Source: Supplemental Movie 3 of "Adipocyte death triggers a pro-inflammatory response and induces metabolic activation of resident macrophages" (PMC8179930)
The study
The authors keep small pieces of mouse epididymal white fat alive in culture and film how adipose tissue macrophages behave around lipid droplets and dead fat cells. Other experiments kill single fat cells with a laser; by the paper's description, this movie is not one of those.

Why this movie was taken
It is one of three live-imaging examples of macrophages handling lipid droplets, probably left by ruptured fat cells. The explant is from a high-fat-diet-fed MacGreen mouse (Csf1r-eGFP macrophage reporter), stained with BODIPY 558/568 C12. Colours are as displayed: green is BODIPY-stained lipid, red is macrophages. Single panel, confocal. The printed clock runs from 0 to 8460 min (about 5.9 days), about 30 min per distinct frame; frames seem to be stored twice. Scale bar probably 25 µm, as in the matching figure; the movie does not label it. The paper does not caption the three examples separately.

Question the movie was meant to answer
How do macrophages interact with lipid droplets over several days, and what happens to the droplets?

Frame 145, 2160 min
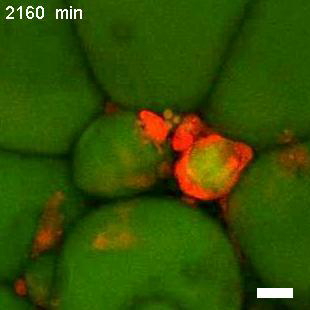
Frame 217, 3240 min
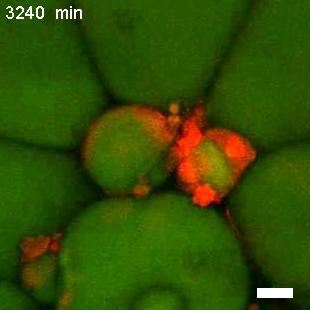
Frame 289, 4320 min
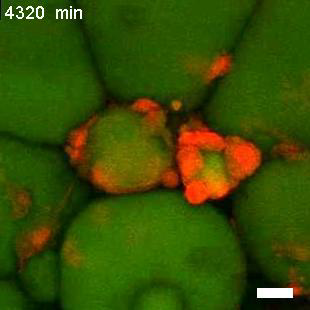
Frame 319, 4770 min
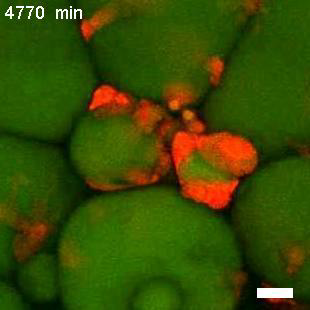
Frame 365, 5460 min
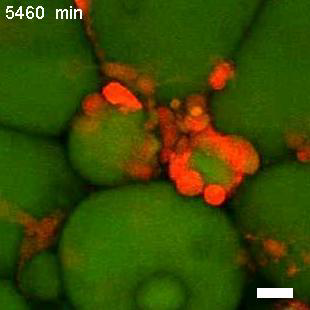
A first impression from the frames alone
Macrophages move directly from one lipid body to the next. Seen: at 2010-2040 min a rim lobe disappears as a macrophage body appears on the smaller adipocyte, about 15 µm away. At 7575-7650 min a compact rim cell crawls about 25 µm along the largest adipocyte's edge to the same fat cell, then seems to join its cover. Known: crown macrophages are often shown in fixed tissue, where such transfers cannot be seen. Inference: experienced, possibly lipid-carrying cells may seed a neighbouring crown and help crowns cluster. Cargo transfer was not shown.

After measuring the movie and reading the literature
Macrophages cross between neighbouring fat bodies
In one film of living mouse fat, two macrophages appear to cross directly from the ring around one fat remnant to a neighbouring fat cell that is itself later surrounded, the first while the remnant is still large and the second when it has almost gone.

No test in these files can label one cell, see depth or compare direction with chance, so what follows concerns two visible crossings in one field and not a rule for crowns.

The field holds a lipid remnant wrapped by macrophages and, beside it, a smaller fat cell that the paper uses as its example of crown formation. Two of two proposed crossings between them are seen.

At 2010-2040 min a lobe of the first crown sends a streamer over the gap, stretches, and becomes a bright body on the neighbour, with a tail for about an hour. The lobe lost about 310 bright pixels and the facing flank gained about 420, from zero; no other moment shows such a pair, though the boxes were chosen afterwards. The gain exceeds the loss, so a second cell or mere flattening remains possible. Frames are distinct, 15 min apart and steady.

At 7590-7665 min a compact cell crosses 27 um in successive frames and flattens under the neighbour. The first reader's picture changes here: the first remnant had by then nearly lost its lipid, so this cell leaves debris and not an intact droplet. Its earlier place on the rim rests on viewing, because tracking confuses two touching cells before frame 458.

Seeding is not shown, and some numbers speak against it. Bright contact existed at the start (88 px), vanished, rose after the first crossing (433 px around frame 181), fell to 77 and, much later, 21, and only then climbed towards the final cover. The arriving cell was not followed as a lasting member. Other macrophages reached the fat cell independently. The first crown thinned before the crossing and then recovered. No lipid cargo is evident. Undirected crawling between close bodies would look the same.

Movie 2, the only testable other movie, gives no clear case: cells bridge two bodies but none can be followed across. Movies 1 and 4 cannot test it.

The paper reports local origin of crown macrophages and suggests recruitment within the tissue, without naming an adjacent crown as source. The nearest published behaviour I opened is in fly embryos, where macrophages move on to successive corpses. Nine searches found no report of crown-to-crown movement, but a 2015 live-imaging paper by the same group was not accessible. What is left is modest: crown macrophages in this field were not captive. Photoconverting rim cells would show how often this happens and whether it matters for the next crown.

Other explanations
1. A different cell rises from another depth while the lobe retracts: about 10% for event 1. For: area rises about 30%. Against: streamer, tail and paired timing. 
2. One cell stretched across both bodies, not leaving: about 20% for frames 136-141, when a tail remains; less later, as the lobe stays small and the body stays on the flank to 159. 
3. Drift, focus jump or splice: under 3%. 
4. Direct crossing, but by undirected local crawling with no role in seeding: compatible with everything measured and at least as likely as seeding, given two events, no direction null and coverage that fell back after event 1. 
5. Daughter of a dividing rim macrophage: about 5%; no division figure seen, no nuclear label.

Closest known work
Nearest opened: PMC7612538 (passages): fly embryo macrophages stay motile and move to and engulf successive corpses. Same: one phagocyte serves successive targets. Differs: whole small corpses, not giant lipid remnants ringed by many cells. 
PMC8179930 (opened): local origin and proposed within-tissue recruitment; same movie; no crown-to-crown crossing described. 
PMC4823955 (abstract only): migration and proliferation both add to adipose macrophages in obesity; no source crown. 
PMC12848297 (opened by word search only): later explant study of lysosomal exocytosis in crowns; the terms matched only its reference list, which names Gericke 2015, a live-imaging method for adipose macrophages. I could not find that paper and have not read it; it may hold motility data. 
Left as new, if it stands: two visible crossings from one adipose crown to an adjacent fat cell.

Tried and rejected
Duplicate or spliced frames and drift as the cause: rejected. My earlier wording 'first bright, lasting macrophage' is withdrawn: 88 bright pixels were already present at the start and coverage fell again after event 1. Automatic tracking of the event 2 cell: usable at 458-512, unreliable at 433-457, lost at 513. Clear transfer in Movie 2 around frames 91-111 and 205-225: not resolved. Lipid cargo: no evidence.

